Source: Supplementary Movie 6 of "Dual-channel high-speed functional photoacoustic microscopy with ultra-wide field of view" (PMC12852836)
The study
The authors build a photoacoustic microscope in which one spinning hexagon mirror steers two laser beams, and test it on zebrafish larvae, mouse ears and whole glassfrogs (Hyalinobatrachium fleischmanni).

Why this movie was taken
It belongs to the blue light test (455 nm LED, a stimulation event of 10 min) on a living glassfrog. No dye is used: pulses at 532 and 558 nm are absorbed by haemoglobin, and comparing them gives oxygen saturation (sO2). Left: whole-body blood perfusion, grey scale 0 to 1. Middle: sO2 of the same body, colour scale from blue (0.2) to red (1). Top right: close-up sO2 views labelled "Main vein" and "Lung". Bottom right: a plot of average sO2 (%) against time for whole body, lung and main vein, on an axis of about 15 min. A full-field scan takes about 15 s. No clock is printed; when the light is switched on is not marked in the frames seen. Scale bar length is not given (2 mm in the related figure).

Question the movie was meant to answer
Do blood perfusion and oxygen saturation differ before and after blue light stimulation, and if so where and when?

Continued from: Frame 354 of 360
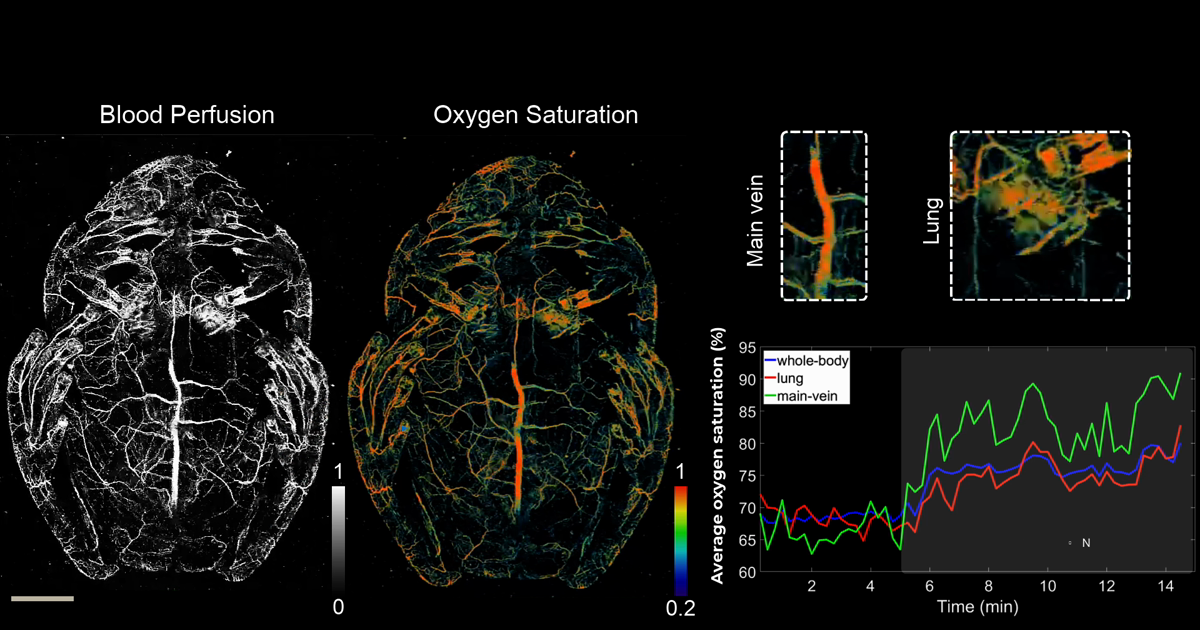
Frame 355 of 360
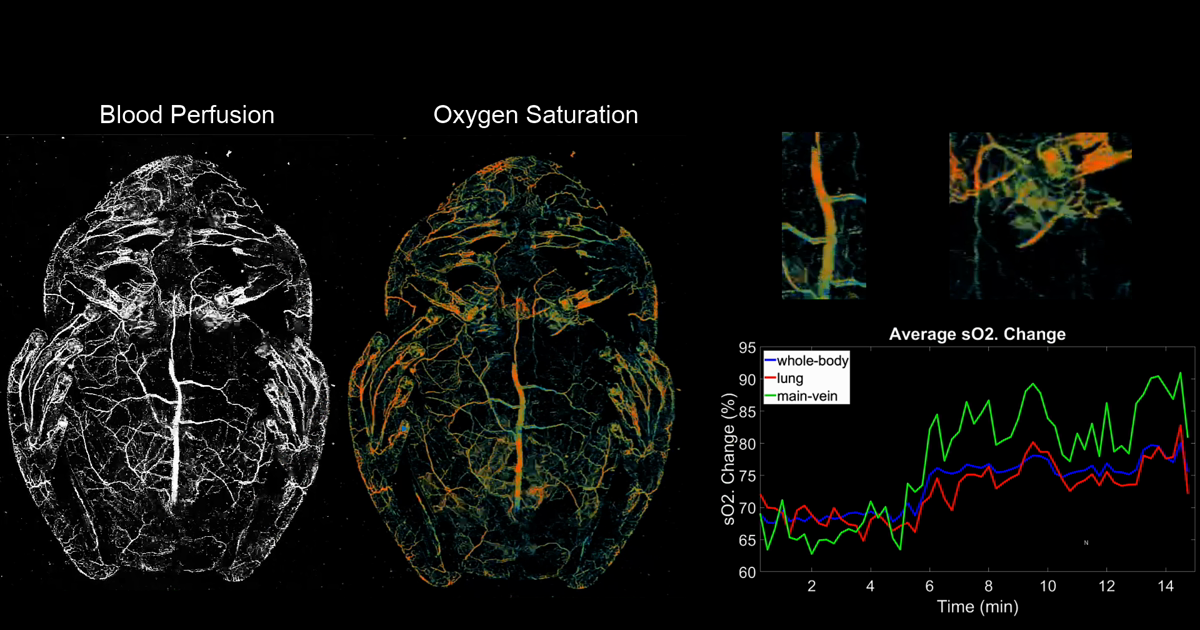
The frog loses much of its oxygen gain near the end of the light. The newly drawn points at about 14.75 min, which belong to the previous scan, fall in all three regions at once: the main vein from 91% to about 81%, the whole body from 80% to 75-76% and the lung from 83% to about 72%. Vein and whole body remain above baseline, but the lung is back at its old ceiling, so its peak was not sustained.

The final scan, which would lie at about 15 min and is never plotted, looks poorer still. The vein loses saturation along its whole length, including the tailward half that had stayed rich throughout, and its side branches and the lung cluster turn poorer too. Poorer blood joining at the branches cannot explain the tailward loss, so slower tissue flow, less skin uptake or a lower arterial supply is more likely. Major vessels stay filled and the belly mesh looks fuller, so blood carries less oxygen per red cell rather than leaving the surface. The shared fall suggests a breathing or cardiac swing, though lung vessels also rearrange.

The band had extended to about 15 min, so this scan sits at its end, and recovery after light cannot be claimed.

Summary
The frog's red cells report both where blood is and how much oxygen it carries. Saturation depends on loading in lungs and skin, mixing in a single ventricle, and extraction by tissues. The plot runs one scan (15 s) behind the images, so events are dated here by their own scan. For the first 5 min, whole-body saturation stayed near 67-70%, while the lung (65-72%) and main vein (63-71%) wandered and few vessels were filled. In the first scan under light, about 5.25 min, the main vein averaged 74% while the surface was at its sparsest. Vessels then filled in order: chest and some belly branches at 5.5 min, snout and chest at 5.75 min, trunk and limbs at 6 min. Oxygen leapt with the trunk filling at 6 min: vein 82%, whole body 75%. Filling peaked near 8.5 min and eased by about a quarter. Saturation kept swinging: vein 89% at 9.5 min, 77% at 10.75 min and 91% at 14.5 min. At 14.75 min all three fell, to 81% (vein), 75-76% (whole body) and 72% (lung), and the last scan looks poorer still. Relaxed arterioles, faster flow and less extraction per red cell probably contribute, with added skin or lung uptake.

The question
Partly. In this frog, perfusion and saturation clearly differ before and during light. Frames 1 and 115 show the sparse baseline, 121 the first light scan, 133 the head filling, 139 the trunk filling with the large venous rise, and 193 the established state. Imaged vessel area rises roughly four-fold, from about 4-6% to 20%, while a bright speck beside the frog keeps its look, so a change in gain or colour scale is unlikely. The vein changes earliest and most; whole-body saturation gains about 7-11 points; the lung rises less reliably. The movie cannot show recovery, because it ends as the light does. With one animal and no unlit or heat control, it cannot separate blue-light vessel relaxation from arousal, warming or slow drift. Arousal is a strong rival: in the study's movie of another frog falling asleep, vessels empty and saturation falls within about a minute or two, nearly the reverse of this response.

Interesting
First, the main vein mostly ran below the lung and whole-body averages before light, then above both. Skin-draining blood may enrich it, although the lung average mixes vessel types. The reversal is clear; its cause is uncertain. Bathing the skin in nitrogen while imaging identified pulmonary, arterial and cutaneous vessels would test this.

Second, saturation swung during steady light, with vein and lung often sharing peaks and falls over minutes while major vessels stayed filled. Episodic breathing or cardiac output could drive this. I am moderately sure the swings are physiological, because the regions agree, but shared motion is possible. Simultaneous breathing and ECG recording, with faster repeated scans, could show which leads.

Third, the vein's middle stretch, where side branches join, was often poorer than both its headward end and its tailward half, as in frames 133, 253 and 301. Poorer tributaries could lower the middle, but simple mixing cannot make blood rich again further headward. Unmixed streams, or depth and signal strength, could, so confidence is low. Flow-direction imaging and depth-resolved saturation across the vein would test it.

